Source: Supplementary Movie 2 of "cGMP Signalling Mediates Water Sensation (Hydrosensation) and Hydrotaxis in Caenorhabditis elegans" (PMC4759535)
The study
The authors ask whether adult Caenorhabditis elegans can sense the water content of the agar they crawl on, and which genes and neurons might be involved. They use several behavioural tests, mutants, light-controlled enzymes and calcium imaging.

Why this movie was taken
It shows the drop test on a single adult wild-type worm (strain N2, the label in the frames). A microdrop (a few hundred nanolitres) of ultrapure water is delivered from a glass micropipette onto the agar in front of a worm that is crawling forward, so that its nose meets the liquid drop. Companion movies use a drop already absorbed into the agar, or phosphate-buffered saline instead of water. Grey-level images from a stereomicroscope with a camera; no fluorescent marker; one panel. The tapered object at the right of the first frame is the micropipette. Magnification seems to differ between the first and last frames. No clock or scale bar is seen in these two frames, and the frame interval is not stated. Whether the plate is plain 2% agar or NGM is not stated.

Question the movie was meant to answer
What, if anything, does the worm's movement do when its nose touches the water drop?

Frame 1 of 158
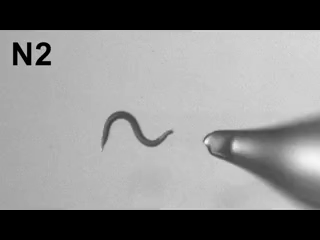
The worm is still in its pre-stimulus state, with its body in the S-shaped posture of normal crawling. Alternating bends along its length fit dorsal and ventral body-wall muscles contracting in opposite phase. One frame cannot show direction, but the finely tapered end looks like the tail and the blunter end, facing the pipette, the head, which agrees with the forward approach described.

In C. elegans generally, a thin water film presses the worm to the agar, and bends passed from head to tail push it forward. B-type motor neurons, supported by the AVB and PVC interneurons, drive this gait. A-type motor neurons under AVA, AVD and AVE drive reversal. Sensory endings at the nose, including the amphid neurons and touch-sensitive cells such as FLP and OLQ, can shift the balance between the two.

The drop will test whether water at the nose shifts that balance. Pure water brings wetness, low osmolarity, loss of ions and a mechanical, capillary contact all at once, so this movie alone cannot separate them; the buffer and absorbed-drop movies help.

No drop is visible on the agar yet. The curved boundary inside the pipette tip is probably the water meniscus, and the nose is still a little over a quarter of a body length away.

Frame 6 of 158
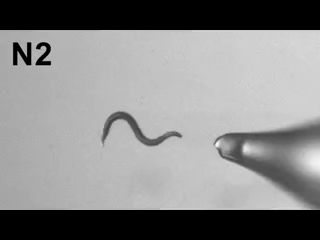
The worm is crawling forward, which settles the direction left open in the first note: its nose extends by just under a tenth of a body length while the tail tip draws up along the same curved path. The two large mid-body bends stay almost fixed on the agar as the body slides through them, so each bend passes tailward along the worm with little slip, turning muscle contraction into thrust.

At the front, the head starts the next bend, with the nose curling toward the opposite side from the bend just behind it. In C. elegans generally, head motor neurons such as SMD and RMD help drive these swings, and stretch-sensitive B-type motor neurons pass each bend backward. This one is probably the ordinary head swing rather than steering.

The pipette has pulled back by about as much as the worm advanced, so the gap is nearly unchanged. No drop is visible, so this is baseline locomotion before any water contact.

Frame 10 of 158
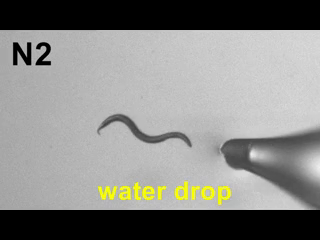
The worm is still crawling forward before contact, so any response to the water has not yet begun. Its nose advances by roughly a tenth of a body length, and the shallow head curl seen earlier deepens to the same side, forming a full new front bend. Muscles on the inner side of that bend are probably contracting while the opposite side relaxes, supplying the next bend of the forward gait.

The mid-body bends stay nearly in place, but the rear bend opens out and the tail swings outside its former path, so the "little slip" noted earlier does not hold at the tail.

At the pipette, liquid fills the tip and swells beneath it, probably the emerging drop. The nose remains about a quarter of a body length away. The body slides along its own path by a similar 3–4% of its length at each new image of the interval, so thrust is steady and nothing suggests that the worm senses the water at a distance.

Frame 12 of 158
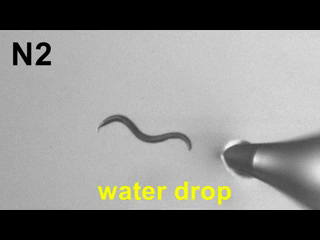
The water now appears to be reaching the agar while the worm is still in its forward-crawling posture. A bright-edged meniscus wraps both sides of the pipette tip, where earlier liquid swelled mainly beneath it, so the drop is probably wetting the surface and spreading around the glass.

The worm's nose is still more than a quarter of a body length from the visible edge of this liquid, so its nose endings have not met the drop. The head bend tightens to the same side as before, probably because muscles on its inner side keep shortening as the head swing continues. The mid-body bends hardly move and the tail tip shifts only slightly, so net advance is very small over these two frames.

Water vapour could in principle reach the nose first, and worms are known to sense humidity, but nothing here requires that. The deeper curl continues a swing begun earlier and there is no reversal, so this is still baseline.

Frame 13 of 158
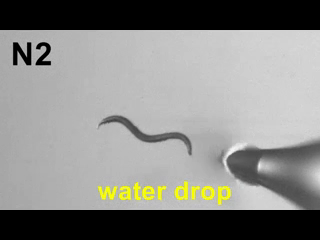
The worm is still crawling forward before contact, now feeding its head further into the bend it has been building. The nose moves on by only about 4% of body length, along the curl instead of straight at the pipette, so body-wall muscles on the inner side of the head bend are probably still shortened. The bends behind drift very slightly tailward while the tail tip hardly advances, which would fit the wave running with a little slip, though the shift is near the limit of what can be read.

The pipette has moved slightly away, with the bright liquid edge still around its tip, so the water has not clearly separated as a free drop. A faint dark patch on the agar beside the tip could be wetted or dented surface, or shadow. The nose remains more than a quarter of a body length from the liquid, so the nose endings have not been wetted and the locomotor circuit still shows its baseline forward state.

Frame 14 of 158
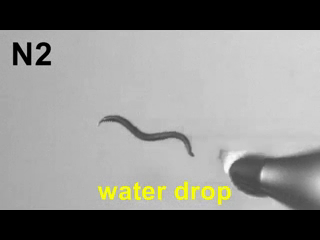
The worm is still crawling forward before contact, but its head has begun to unbend. The nose tip, which pointed along the inside of the curl, now turns slightly outward toward the water, while the bend just behind it persists. Muscles on the inner side of the nose region are probably relaxing as the opposite side starts to shorten, the usual start of the next head swing. The tail tip draws up a little along the body's path and the mid-body bends sit slightly further tailward, so the forward wave is still running.

The pipette shifts away, but a bright patch with a dark rim stays near its former tip. The small dark mark noted last time is therefore more likely the edge of deposited water than the pipette's shadow, although the tip may still touch the drop.

The nose remains over a fifth of a body length from that rim. Its turn happens to face the water, but one small swing without contact is not evidence of sensing.

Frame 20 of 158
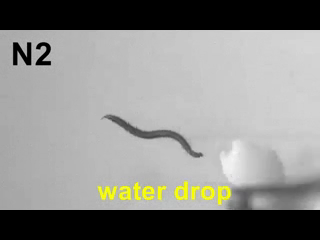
The worm completes the head swing that had just begun and keeps crawling forward, still before contact. Its nose now points along its path toward the drop, forming a new bend opposite to the one behind it, so muscles on the former outer side are probably now shortening. The nose has advanced by just under a tenth of a body length, mostly late in the interval. The earlier stillness is shared by the pipette, so it need not be a pause by the worm.

The tail tip follows, while the older bends shift tailward over the agar. The forward wave therefore continues with some slip, as suspected earlier.

The pipette has moved aside to expose a free drop about half a body length wide, whose near edge matches the dark mark seen before, confirming it as deposited water. The nose is still roughly 15% of a body length away. With the wave uninterrupted, nothing yet indicates a switch from forward to reversal drive.

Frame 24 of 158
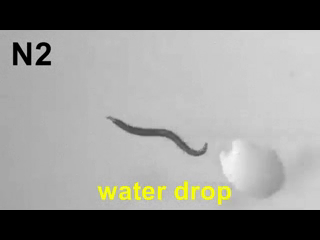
The worm is still crawling forward before contact, and its head swing is now carrying the nose sideways in front of the drop. The bend that was just starting at frame 20 deepens into a hook, so muscles on its inner side have probably shortened further. The nose moves through this bend while the outside of the bend stays almost fixed on the agar. The tail tip draws up by about 5% of body length, mostly in the second half of the interval, and the mid-body bends flatten and shift slightly tailward, so the forward wave is still running.

The pipette has left and the drop keeps its outline, so any change in the gap now comes from the worm. The nose stays a little over a tenth of a body length away because the swing runs along the water's near edge. This could look like avoidance, but the head curled about as deeply before the drop was released, so an ordinary swing explains it. Vapour sensing remains possible but untested, and no reversal is visible.

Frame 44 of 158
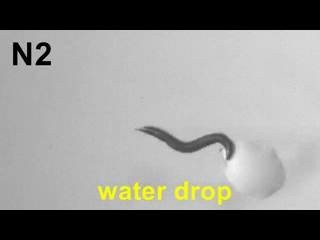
The worm has crawled into the water, so the stimulus has now arrived, and no reversal is visible yet. Its tail draws up about a quarter of a body length as older bends pass tailward. The head finishes its swing away from the drop, then muscles on the opposite side probably shorten and the next swing hooks the nose into the water's near edge. Approaching without hesitation weakens the avoidance reading raised at frame 24 and gives no sign that vapour changed the gait.

On contact, the drop's near edge changes shape, a bright meniscus appears beside the head, and the body suddenly looks thicker and smoother. Water is probably wicking along the cuticle by capillarity, although a simultaneous change in image sharpness may add to the thickening. The stimulus may therefore reach body touch neurons as well as nose endings. The tail is still advancing at contact, so forward drive has not visibly switched off.

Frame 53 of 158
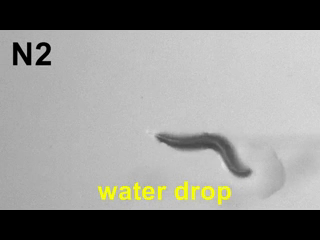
The worm keeps crawling forward into the water, so nose contact has not yet triggered a reversal. Its nose advances by about a fifth of a body length, well inside the drop's original outline, while the tail draws up behind it. The head also finishes its hook and bends the opposite way, so muscles on the formerly stretched side are probably now shortening. Head swings and forward drive therefore both continue after wetting, although a delayed response remains possible.

The drop loses its bright dome and near edge while its far edge stays put, and the body looks thicker and blurred. This strengthens the earlier wicking idea: water is probably draining along the cuticle, with the liquid coat magnifying the outline.

The front crest stays nearly fixed on the agar, so the body still grips there. The rear bends flatten, perhaps because the thicker film changes capillary grip or simply because of gait phase; no swimming-like thrashing is visible.

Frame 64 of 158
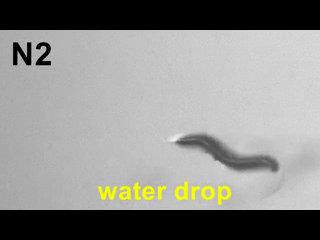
The worm keeps crawling forward through the wetted patch and completes another head swing, so water on its nose has still not produced a reversal. Its nose first curls deeper to the side already begun, then swings back and hooks the other way near the drop's far edge, probably as head muscles on opposite sides shorten in turn. The rhythm that makes new bends therefore still works after wetting.

The tail draws up by almost a fifth of a body length while the mid-body crest shifts slightly tailward, so the forward wave still gives thrust with some slip. The flattened rear posture becomes curved again, which favours gait phase over lost grip. The tail barely advances at the very end, but this is too brief to call a pause.

A meniscus appears inside the head bend and a bright streak grows at the tail tip, fitting water held along the cuticle. The drop's remaining outline fades, probably through drainage or absorption.

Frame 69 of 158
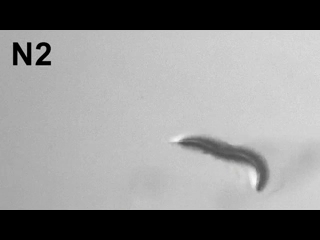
The worm's forward progress has nearly stalled while its head makes a deep sideways sweep, with no reversal visible. The nose swings by about a fifth of a body length, fast at first and then more slowly, turning the small hook into a broad bend across the front of the body. Muscles on the inner side of that bend are probably shortening strongly. Meanwhile the tail tip draws up by only about 2–4% of body length, so the slowing noted at the end of the last interval now lasts longer.

The bending wave itself has not slowed: it shifts tailward by about 17% of body length, at least as fast as just after wetting, while the body slides forward by only about 5%. The mid-body bend flattens and moves sideways instead of holding its place on the agar. Bending is therefore giving little thrust, and slip, perhaps because the added water or the flattened rear bends weaken lateral grip, explains this better than a loss of forward drive. The deep bend could still be an ordinary head swing or the start of a turn.

The bright meniscus inside the head bend widens as that flank turns toward the side from which the original drop was also brightest, so its size is no measure of the water held there. The body stays about twice its dry width, so water probably still coats the head.

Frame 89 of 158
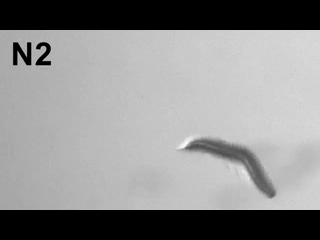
The worm stops making headway and, at the very end of the interval, its bending wave changes direction: a reversal is starting. Until then the deep bend of frame 69 tightens slightly, then opens as the nose reaches out and hooks to the opposite side. Muscles on opposite sides of the head are probably still shortening in turn, so that sweep was a head swing, not the start of a turn. Over this part the tail tip gains only about 6% of body length. The wave still runs tailward but more slowly than before, so forward drive is probably fading, in addition to the slip seen earlier.

By frame 87 the front bend, which had been creeping tailward, starts to move toward the head, and the body slides back by about 3% of its length. The nose hook unwinds and the tail tip curls and edges back. A wave travelling headward, together with this first backward slide, is the signature of reversal and does not fit another head swing. A-type motor neurons have probably begun to take over from B-type, although no neuron is imaged here.

The nose met the water at frames 40–42, so the switch comes about 45 frames, or roughly one and a half undulation cycles, later. The body keeps its doubled width, so its water coat is probably still in place at the switch.

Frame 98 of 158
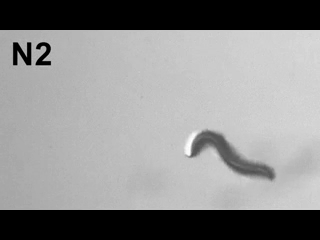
The worm is now in reversal, with its bending wave running from tail to head throughout the interval. The front bend moves toward the nose, making the nose hook inward as it arrives, and runs out there as the head straightens. Behind it, an opposite bend forms and also shifts headward, while the tail curl deepens, mostly late in the interval.

In C. elegans generally, AVA works with AVD and AVE to drive A-type motor neurons, which generate the backward rhythm themselves and are set in motion by AVA (PMC5780044). That circuit has probably taken over from forward drive. Backward thrust is still small: the wave covers about a quarter of the body length, but the body slides back by well under a tenth, mostly late, and the tail tip curls inward without leading the way. The nose swings mainly sideways. The wet body is therefore still slipping, as it did during the stall.

The switch comes well after contact, so it could be a delayed water response or a spontaneous reversal. The bright head streak regrows and then vanishes as the head turns, which follows the angle of the flank to the light and does not report drying.

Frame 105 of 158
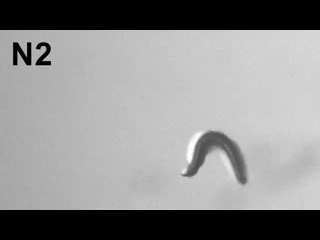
The worm's reversal now gives real backward thrust. Its tail tip backs out along a new path by about 15% of body length, while the nose withdraws by about a quarter, mostly in the middle of the interval. The front bend runs out at the nose, the large crest behind it shifts slightly headward, and a new opposite hook starts at the tail tip. The wave is therefore being renewed from the tail, as expected if A-type motor neurons, probably under AVA, AVD and AVE, now dominate.

The body slides backward through a crest that barely moves on the agar. It slides by about 20% of its length while the wave moves about 30%, much the same yield as in forward crawling just after wetting and far better than during the stall. The body is still close to twice its dry width, so a water coat alone does not abolish grip. The earlier slip more probably reflects the flattened posture or deeper water at that moment.

The reversal could still be a delayed water response or spontaneous; one worm cannot decide.

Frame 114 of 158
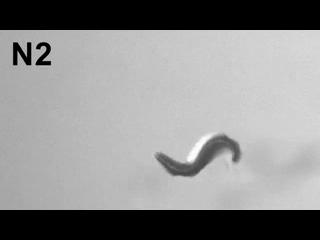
The worm keeps backing away in a sustained reversal, with the tail now leading properly. The tail tip moves out by about a quarter of a body length at a fairly steady pace, and the nose withdraws by about a fifth. The small tail hook seen at frame 105 has grown into a full bend that stays almost fixed on the agar while the body slides backward through it. The older crest shifts headward by almost a tenth. Grip is therefore good, and A-type motor neurons are probably still passing new bends forward from the tail.

The head mostly trails along its earlier path without the wide sweeps made during the stall, then curls inward late. In C. elegans generally, tyramine from RIM suppresses head swings during touch-evoked reversals by acting on neck muscles and head motor neurons (PMC8932558), which could contribute here. The late curl fits the wave reaching the head, though it could precede a turn.

The body outline is slightly narrower than at the start of the reversal but still well over one and a half times its dry width, so some water has probably been left behind while much still coats the worm. The reversal therefore continues in a worm that is still wet.

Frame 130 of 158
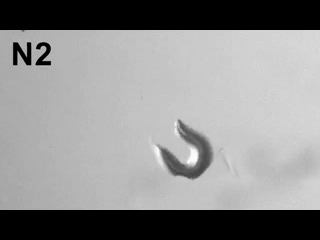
The worm ends its reversal and makes a deep, omega-like turn that points its head away from where the drop was. At first the tail backs out by nearly a fifth of a body length while the nose straightens, so the inward curl at frame 114 was not the start of this turn. Backing stops at about frame 120. The head then bends the opposite way and folds back toward the tail, and the tail draws up as the body slides forward through a nearly fixed crest. By the end the body is a U and the nose reaches out on a new, almost opposite heading.

Forward drive through B-type motor neurons has probably returned, with strong one-sided shortening of head and neck muscles. In C. elegans generally, SMD and RIV neurons help produce such turns, usually ventrally; the side cannot be read here. In touch-evoked escape, too, the turn begins as a steep head bend when forward movement restarts (PMC3614513), the order seen here.

The body keeps its thickened outline, so the cuticle is probably still wet. Reversal plus turn is the worm's usual escape sequence, which fits water avoidance, but spontaneous pirouettes look the same.

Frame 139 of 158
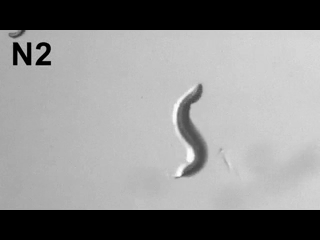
The worm has left the turn and resumed forward crawling, which supports the return to B-type motor neuron drive suggested at frame 130. Its nose reaches out by more than a third of a body length, and the tail tip follows by about as much. The U opens into a normal S as the body slides through a bend that stays almost fixed on the agar, with almost no slip, so grip is good.

The head first bends away from the side of the turn, sharply in mid-interval, then partly straightens as it advances. The muscles shortened on one side for the turn have therefore probably relaxed, and ordinary alternation has returned.

The nose now points across the original approach rather than back along it, so the "almost opposite" heading at frame 130 included a passing head swing. The body is still well over one and a half times its dry width, suggesting that the cuticle remains wet. Residual water is thus compatible with forward crawling, so wetness alone does not keep the worm reversing, though adaptation is possible.

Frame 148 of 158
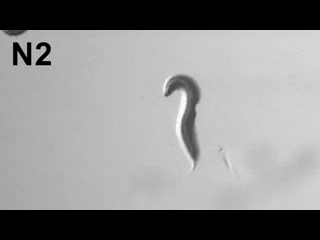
The worm keeps crawling forward, now making another deep head swing, this time back to the side on which it turned. Its nose first reaches ahead while rotating across the body axis, then hooks over and begins to point backward, so muscles on that side of the head and neck are probably shortening. The tail tip draws up by about a sixth of a body length, mostly early and again at the very end, and the front mid-body crest stays nearly fixed. Thrust therefore continues, although the rear bends flatten.

The return to the turn side fits the head alternation noted at frame 139, but the hook is deep enough that a second turn without a new reversal remains possible. It would steer the worm further from the pipette's side.

The bright flank keeps facing the same way as the body changes shape, as expected of a side-lit meniscus, so it shows that water is present but not how much. The outline has hardly narrowed. The tapered tail is clearer, perhaps because its water film is thinning or because it now lies at a better angle to the light.

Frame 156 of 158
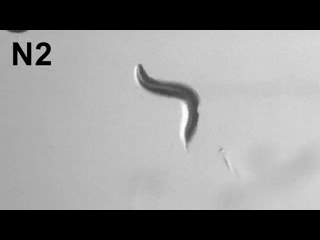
The worm keeps crawling forward, and the deep hook of frame 148 opens instead of closing into a second turn. Its nose lifts out of the hook, slowly at first and then quickly, and ends bent the opposite way. It advances by about a third of a body length, so head muscles on the two sides are probably shortening in turn again.

The bend behind the hook stays nearly fixed on the agar and now lies further back on the body, while the tail tip draws up by almost a fifth of a body length. The worm therefore slides through it with good grip. Following this bend also steers the front of the body away from the pipette's side, so the hook contributed to reorientation.

After entering the water, the worm thus continued forward, stalled, reversed, turned and left on a new heading. In the companion movies a worm coated in the same way by a buffer drop never reversed its wave, whereas a worm reaching absorbed pure water reversed and turned. That contrast favours a delayed avoidance of water over a reaction to being coated. Each condition is one worm, so a spontaneous reversal remains possible, and wetness, low osmolarity and ion loss are not fully separated.

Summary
The worm crawls by passing alternating dorsal and ventral bends along its body, gripping the agar through a thin water film. In C. elegans generally, B-type motor neurons drive forward waves and A-type motor neurons drive reversals (PMC5780044), and nose sensory input can shift the balance between them. No neuron was imaged here.

From frames 1 to 24 the worm approached with ordinary head swings while the drop was released and the pipette withdrew. Its nose met the drop at frames 40–42. It kept advancing through frame 64, while the drop lost its dome and the body outline doubled in width at unchanged length, probably because water wicked along the cuticle. Progress then nearly stalled (frames 64–85), first because the forward wave slipped, then because the wave itself slowed. The bending wave switched to tail-to-head by frame 87. Backward thrust was weak until frame 98, then clear backing followed to about frame 120. By frame 130 the worm had made a deep, omega-like turn. It resumed forward crawling by frame 139 and by frame 156 was leaving on a new heading, away from the drop site.

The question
The worm did not reverse at first contact. It crawled on into the water (frames 44–64), stalled (64–85), reversed (87–120), turned deeply (by 130) and crawled away (139–156). Reversal began about 45 frames, or one and a half undulation cycles, after contact; the delay in seconds is unknown. The movie shows this sequence clearly but answers only partly whether water caused it, because spontaneous reversals look the same. The companion movies help. A worm that met a buffer drop thickened in the same way, slowed at times, but kept its forward wave to the end, so coating and capillary contact did not by themselves force a reversal. A worm that met absorbed pure water paused and reversed within about one head swing of entering the area. Together these favour a response to pure water, but each is one worm, and wetness, low osmolarity and ion loss are not separated. The gait before contact showed no convincing response at a distance.

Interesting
First, forward drive outlasted nose wetting, and the stall began as slip. The forward wave ran at full rate while the body slid only about a third as far, so the stall itself is not evidence of a decision. The worm may integrate the stimulus, or respond once more of the body is wet. The order of events is clear; the explanation is a guess. Timed recordings of many worms, with AVA and AVB calcium imaging and wetting restricted to nose or tail, would test it.

Second, the drop collapsed as the worm entered, and the body stayed thick in outline to the end. The cuticle probably draws off and carries water, so the stimulus would spread beyond the nose and outlast the drop. I am fairly confident, since body length did not change and buffer did the same. The bright streaks along the body show that a meniscus is present but, being lit from one side, do not measure its size. Dyed water and side-view imaging would test it.

Third, forward crawling resumed while the worm still looked wet. Sensory neurons may adapt, or respond to a change in wetness instead of wetness itself. The escape programme may also simply run its course, because in other work turning neurons suppress touch-evoked reversals during a turn (PMC10617738). My confidence is low. Repeated drops, with sensory neuron imaging during sustained wetting, could distinguish these.

